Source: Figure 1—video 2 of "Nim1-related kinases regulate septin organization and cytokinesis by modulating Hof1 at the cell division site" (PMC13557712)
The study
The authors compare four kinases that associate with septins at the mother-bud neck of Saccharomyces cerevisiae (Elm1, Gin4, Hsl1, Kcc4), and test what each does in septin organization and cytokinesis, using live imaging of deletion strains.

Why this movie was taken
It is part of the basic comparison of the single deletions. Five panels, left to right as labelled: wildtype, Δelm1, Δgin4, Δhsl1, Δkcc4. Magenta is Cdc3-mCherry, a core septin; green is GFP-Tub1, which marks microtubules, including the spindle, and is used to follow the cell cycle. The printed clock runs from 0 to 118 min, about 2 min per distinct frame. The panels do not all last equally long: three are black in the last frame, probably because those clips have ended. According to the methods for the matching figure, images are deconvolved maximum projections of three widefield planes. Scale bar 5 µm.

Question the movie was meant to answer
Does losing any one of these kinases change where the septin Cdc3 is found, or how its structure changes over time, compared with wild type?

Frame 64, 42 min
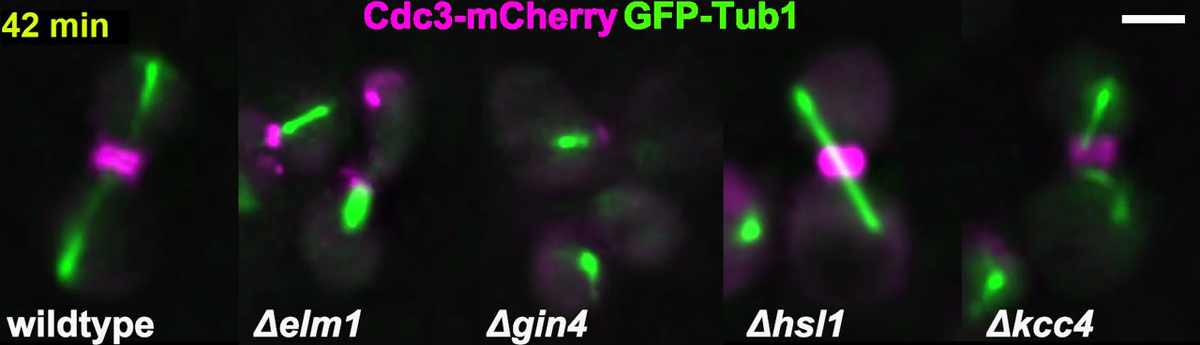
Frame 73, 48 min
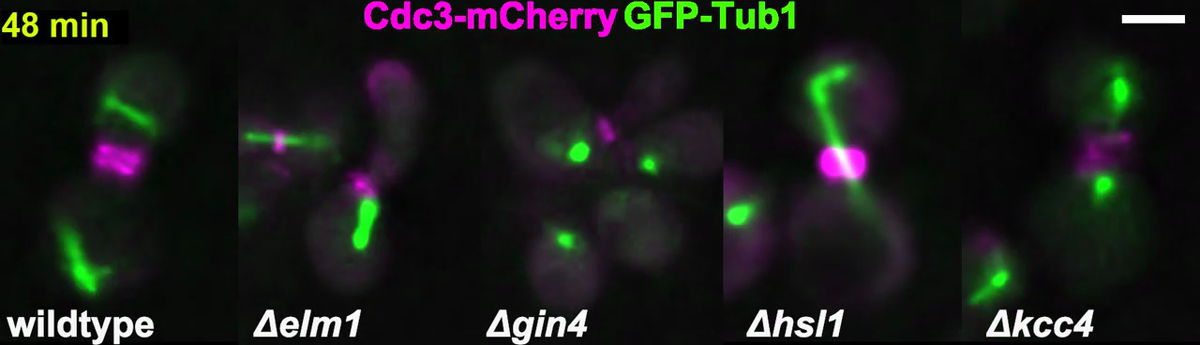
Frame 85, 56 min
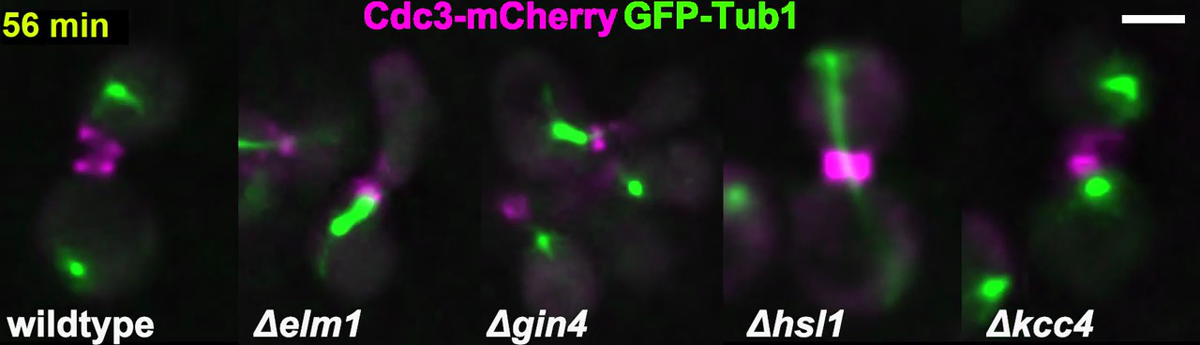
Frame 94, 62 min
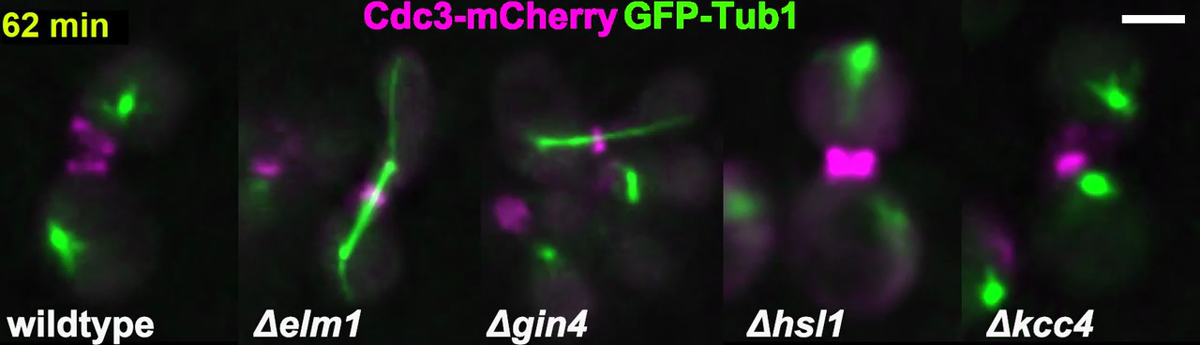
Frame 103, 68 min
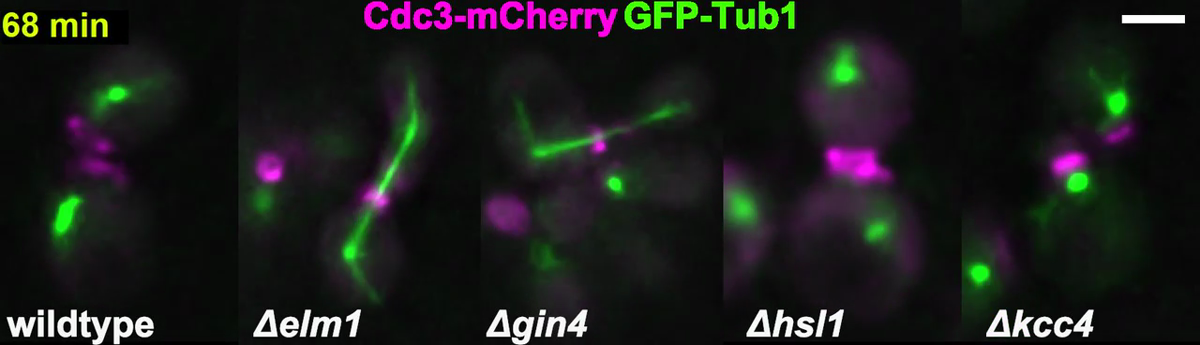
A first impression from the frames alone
Septins reassemble sooner after spindle breakdown in every mutant than in the wild-type cell, and Δkcc4 may hide a phenotype. Seen: aligning cells on spindle parting (wild type about 42 min, Δkcc4 36, Δhsl1 60, Δgin4 74, Δelm1 80), a new compact Cdc3 patch appears about 8 min later in Δelm1, 16-20 min later in Δkcc4, 16 min later in Δgin4 and 26 min later in Δhsl1. The wild-type halves still persist about 30 min later, when the clip ends, with no new patch. Δkcc4 also loses its bud-side band while its mother patch forms. Aligned on the early collar alone, Δkcc4 looks like wild type; aligned on mitotic exit, it does not. Inference: these kinases might slow dismantling of the old rings, or prolong G1 before the next septin recruitment. One cell per strain, and G1 length depends on cell size, so this is only a lead.

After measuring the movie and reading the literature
Faster septin return in mutants not established
In this movie five of eight mutant half-cells rebuilt a septin patch within 28 minutes of spindle breakdown and neither of two wild-type halves did, but three mutant halves also had not, so one cell per strain and an early-ending wild-type clip cannot show that the mutants are faster.

The tests that would decide this finding could not be run: many cells per strain, size-matching, old-ring lifetime, a bud-site marker and a longer wild-type clip. What follows is one cell per strain.

After a yeast cell divides, each half of the old septin ring fades and a new septin patch forms for the next bud. The first reader saw the patch sooner in all four kinase deletions and asked whether the kinases slow this changeover.

The raw times mostly hold. Panels have clean 2-min steps; spindle breakdown falls at 42-44 min in wild type, 36 in Δkcc4, 58-60 in Δhsl1, about 75 in Δgin4 and 80 in Δelm1. Scored separately, mother and daughter patches come at about 4-8 and 16-18 min in Δelm1, 16-18 and 30 in Δkcc4, 12-16 and not within about 30 in Δgin4, and not within 28 and at 24-26 in Δhsl1. The wild-type clip stops at 28-30 min with no bright patch in either half. By 28 min the count is 5 of 8 mutant halves against 0 of 2 wild-type halves: the reader's direction, but a split that chance gives about one time in five. Three mutant halves are no earlier than the wild-type limit, so "every mutant" holds only for the earlier sister of each pair.

Nor is wild type static: from 64 to 72 min its mother-side band shifts about 1.3 µm. This might be new septin, but its signal does not grow, and a similar shift in Δhsl1 faded. Even if new, it would be later than three of four mutant mothers, which counts against my reading.

Ordinary biology could cover the spread. Wild-type mothers recruited Cdc3 within 16 min of ring splitting in 90% of cells at 37°C (cultures here were at 23°C). Daughters have a longer early G1, and G1 depends on size. The Δkcc4 mother is thus not clearly abnormal. The Δelm1 pair is fast; large birth size is a possible cause, untested.

The paper follows 29-41 cells per strain from spindle breakage and calls Δhsl1 and Δkcc4 normal through ring splitting. The text I read does not time the next patch. Its figures could not be opened, and its other movies carry no septin label.

Verdict: individual times seen; a shared strain effect not established and probably a product of sampling and clip length; cause untested. Only Δelm1 deserves a size-matched count.

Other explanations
1. Indirect genotype effect in Δelm1 through large birth size and short G1. For: very long bud, both sisters rebud within 18 min. Against: n=1 cell, size not measured; the Δgin4 pair does not show this in its daughter. About 30%, compatible with the main reading.

2. A direct, shared role of all four kinases in slowing old-ring clearance or delaying new recruitment. For: the direction, 5 of 8 against 0 of 2. Against: 3 of 8 mutant halves no earlier than the wild-type limit; the paper says the kinases leave the neck at the onset of cytokinesis, and no kinase signal is seen returning about 12 min later (short clips). Clearance was not measured. About 6%.

3. The wild-type mother did begin to reassemble at 66-72 min. For: tilted band beside the fading old one, microtubule focus moves to the neck. Against: signal does not rise; the similar Δhsl1 shift faded. About 35%. Even so it would be later than 3 of 4 mutant mothers.

4. Bleaching, focus or display scaling hides a weak wild-type patch. For: wild-type Cdc3 falls from 310 to 84 thousand units between 34 and 72 min; contrast may differ between panels. Against: Δkcc4 patches rise to near saturation after a similar time. About 10%; not tested.

5. In Δelm1, redistribution of disordered neck septins rather than a bud-site patch. For: septins there are disordered beforehand. Against: later growth as a bud-like structure. About 15%.

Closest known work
Nearest, PMC10617600 (passages opened): times new Cdc3-GFP recruitment after ring splitting in wild-type mothers, within 16 min in 90% (n=22, 37°C). Same readout; studies cdc42 and axl2, not these kinases. Left as new: only the timing in kinase deletions, which this movie cannot establish.
PMC7328677 (passages opened): axial budding next to the old ring, septin clouds then ring while the old ring disassembles; longer first phase of G1 in daughters.
PMC2756959 (passages opened): G1 depends on size and mother/daughter identity; the Start-to-bud interval is noisy. No septins.
PMC8656427 (passages opened): review of septin remodelling, Elm1 and Gin4 in septin stability; no timing of the next patch found.
PMC12591035 (passages opened): Bni5, with Gin4 phosphorylation aiding timely remodelling; about ring splitting.
PMC5413497 and PMC3343086 (abstract openings only): double rings disassemble before the next cycle; Elm1 recruitment and septin dynamics.

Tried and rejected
- Neighbouring Δelm1 cell as a second example: a patch appears at 58-60 min near an ending spindle, but seems to belong to a third cell, so not counted.
- Wild-type mother outline to separate rotation from new septin: fitted radius drifted from 58 to 39 px, unusable.
- Automatic split of wild-type halves: usable only from about 62 min; earlier the line cuts the daughter ring.
- Kinase-GFP, Inn1 or Hof1 as stand-ins for the patch: clips too short or wrong stage.
- Opening Figure 1: refused.
- Not run: cell size, old-ring half-life, intensity trace for the Δgin4 daughter.

